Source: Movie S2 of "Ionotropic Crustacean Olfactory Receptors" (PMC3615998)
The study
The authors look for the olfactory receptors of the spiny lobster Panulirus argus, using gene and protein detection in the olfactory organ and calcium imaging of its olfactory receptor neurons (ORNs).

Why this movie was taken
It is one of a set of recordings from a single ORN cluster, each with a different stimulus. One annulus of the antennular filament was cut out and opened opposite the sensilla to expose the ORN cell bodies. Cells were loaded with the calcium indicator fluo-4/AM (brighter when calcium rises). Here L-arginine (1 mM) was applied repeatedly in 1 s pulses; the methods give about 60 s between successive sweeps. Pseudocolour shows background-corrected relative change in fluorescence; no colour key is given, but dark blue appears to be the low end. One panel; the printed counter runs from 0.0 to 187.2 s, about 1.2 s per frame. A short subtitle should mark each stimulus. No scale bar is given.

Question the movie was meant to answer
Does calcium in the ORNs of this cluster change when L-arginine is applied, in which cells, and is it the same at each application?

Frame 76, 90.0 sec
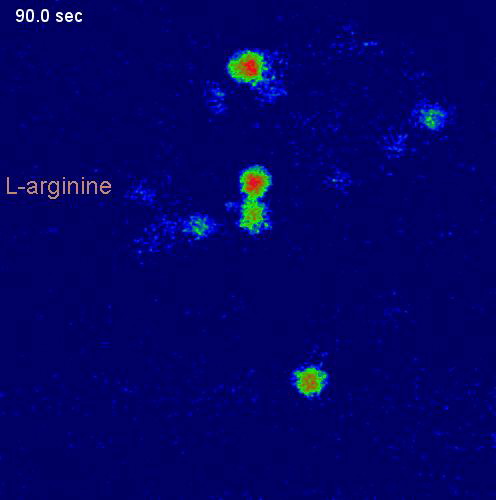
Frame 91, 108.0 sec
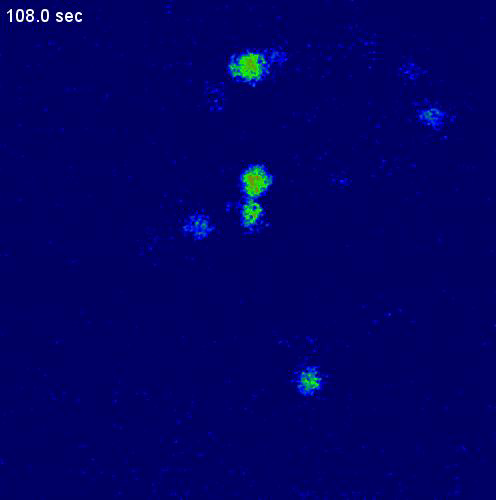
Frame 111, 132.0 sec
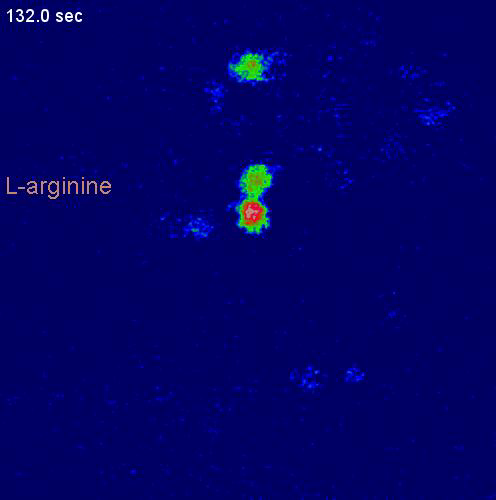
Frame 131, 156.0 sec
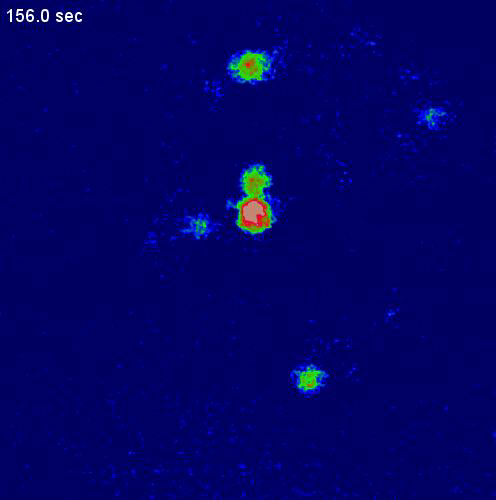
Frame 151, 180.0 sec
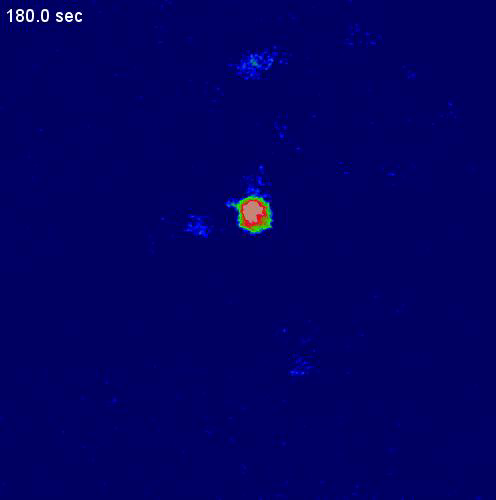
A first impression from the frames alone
One neuron goes from flicker to surges of growing height, then to a plateau of more than 40 s. Seen: the soma flickers weakly before the marker and around 6, 16-19 and 37-40 s, surges near 90, 102 and 123 s with no pulse due, turns up again about 2-3 s after the third response begins, and stays at the top of the display until a slight easing at 182-187 s. Each main episode is larger or longer than the last, while ordinary responders shrink. Known: lobster olfactory organs contain intrinsically bursting ORNs that odorants can phase-reset. Inference: a bursting cell may be moving from discrete bursts to plateau firing, with repeated arginine acting as slow excitatory modulation rather than a trigger. Its earlier collapses within seconds show that extrusion worked at that time. Calcium overload in a damaged cell is the main rival.

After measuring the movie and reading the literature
A lobster smell neuron drifts into sustained high calcium
In one recording, one lobster smell neuron went from brief calcium flickers to growing surges and then about 50 seconds of sustained high signal with no consistent timing to three odour pulses; smaller unprompted climbs occur in other cells under other odours, so an effect of arginine is not shown.

What is missing comes first: there is no odour-free recording, raw fluorescence, spike record or viability test, so the cause of this behaviour is untested. What follows is one cell in one movie.

Most arginine responders here rise together at about 11, 71 and 131 s, decay, and respond a little less each time. One soma of 11 active ones does not. It gives two small events at about 16-19 and 39 s, then surges at 90, 102 and 122 s, none at a due pulse, and stays bright from about 135 s until it begins to fall at 178 s. The signal far exceeds quiet regions, and neither motion nor its neighbour explains it.

The first reading needs three corrections. The 3-6 s flicker belongs mainly to an adjacent soma. Only the three surges from 90 to 122 s grow; the small events do not, and the rim peaks at 2.71, 2.76 and 2.76 thereafter. The flat top is partly the display limit; the rim undulates and is falling by the end.

Arginine is a weak candidate. The same soma is active before the odour response in the food-extract movie and climbs from 54 s with no pulse. Its rises are not demonstrably locked to pulses: 2 of 6 in this movie start within 6 s after a response (p = 0.11), 1 of 8 and 0 of 1 in two others. That test is small and does not exclude locking. Other somata show sustained climbs under aspartate (2 of 10) and acetylcholine (4 of 9), probably about four different cells. None repeats the staircase or reaches its height, and none climbs in the arginine movie, which counts against a simple general drift. If slow positional drift gives the order of the movies, climbers increase with time, as rundown would produce, and this cell later was quiet and fired one brief burst. That order is inferred.

Fluo-4 is known to induce irregular 10-100 s calcium spikes in another neuron type, and the soma looks bright in Fig. 6A, by eye.

The paper does not discuss the cell. Position puts it between ORN13 and an unnumbered cell, and no plotted row shows the escalation. The nearest known work describes bursting lobster ORNs with a consistent pattern per cell; what is left as new is one cell that changes pattern.

Verdict: real surges and a real long high state, partly overstated; spontaneous activity supported; bursting identity, plateau firing and arginine modulation not shown.

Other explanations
(a) Arginine as slow excitatory modulator, about 10%. For: the escalation falls in the arginine movie after two pulses, and a rise follows the third by 2-4 s. Against: a climb in S1 about 43 s after TET, climbs in other cells under other odours, no demonstrable locking. Needs time-matched odour-free recordings; none available.
(b) Calcium overload, photodamage or dye-induced activity, about 40% as the cause of the high state (overlaps with the best explanation). For: bright soma in Fig. 6A (by eye, not measured), enzymatic treatment, rising number of climbers if the movie order is right; BAPTA-type dyes including fluo-4 induce 10-100 s spikes in SCN neurons (PMC2835761). Against permanent damage: fall at 178-187 s, probable later recovery (order inferred; each movie is relative to its own baseline, so a persistently high resting level could be hidden). Needs raw F and a viability check.
(c) Two overlapping somata: shown for the earliest flicker; from 90 s on the centroid stays at (251-253, 212-215), so unlikely for the surges.
(d) Motion, focus or bleed from M, below 3%.
(e) Display clipping alone, below 10%: the rim also stays at about 2-2.8 for over 40 s.
(f) Direct delayed arginine response, about 5%: first rise after each response onset at about 2-5, 14-17 and 2-4 s; n = 3.

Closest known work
PMC3325939 (opened), nearest: same group, preparation and dye. Bursting ORNs show spontaneous calcium oscillations (mean 0.16 Hz, 0.015-0.9 Hz, n = 84), with each cell's pattern and frequency consistent. Same: spontaneous somatic calcium events in single ORNs of a cluster. Left as new: one cell whose pattern is not consistent, passing from small events to growing surges to a roughly 50-s high state.
PMC12991211 (opened): juvenile and adult ORNs with spontaneous calcium oscillations; no escalation in the passages read.
PMC7224200 (opened): cites Bobkov and Ache 2007 for phase-dependent bursting ORNs, about 0.2 Hz; that original was not opened.
PMC2835761 (opened): irregular 10-100 s spikes in SCN neurons, in 18% of fluo-4-loaded cells and below 3% with a protein sensor. Same dye, similar time scale; different animal and cell.
PMC3615998: source paper, opened.

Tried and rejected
Against my reading or inconclusive: (1) the onset-timing test gives p = 0.11 in S2, in the direction of locking, and is underpowered (6 events). The same rule counts wiggles within the TET response and at the S1 counter glitch as onsets, so its 8 for S1 is inflated. (2) In the arginine movie no other soma climbs (1 of 11). (3) A climb was defined as an end level >0.5 above baseline and at least the level before pulse 2; the last frames are 18-38 s after the third marker ends, so slow odour tails are not fully excluded for (258,65). (4) Brightness in Fig. 6A was judged by eye only; the image file is not in the sandbox, and other bright somata did not climb. (5) Two-template unmixing is noisy, and S4 needed an assumed 8-9 px shift; close-up frames show the late S4 climb at the right-neighbour position, but heavy compression leaves that identity uncertain, and if it were the same soma the cell would climb again in S4. (6) No dominant rhythm found for the neighbour in S3 (top peak 5% of power), so 'rhythmic' and 'bursting' are not claimed. (7) S1 counter reads 39.6 s at frame 31 and 38.4 s at frame 33, so S1 times near 36-40 s are not used. (8) Searches for plateau, sensitisation and calcium extrusion in lobster ORNs gave no closer match; openly licensed papers only.

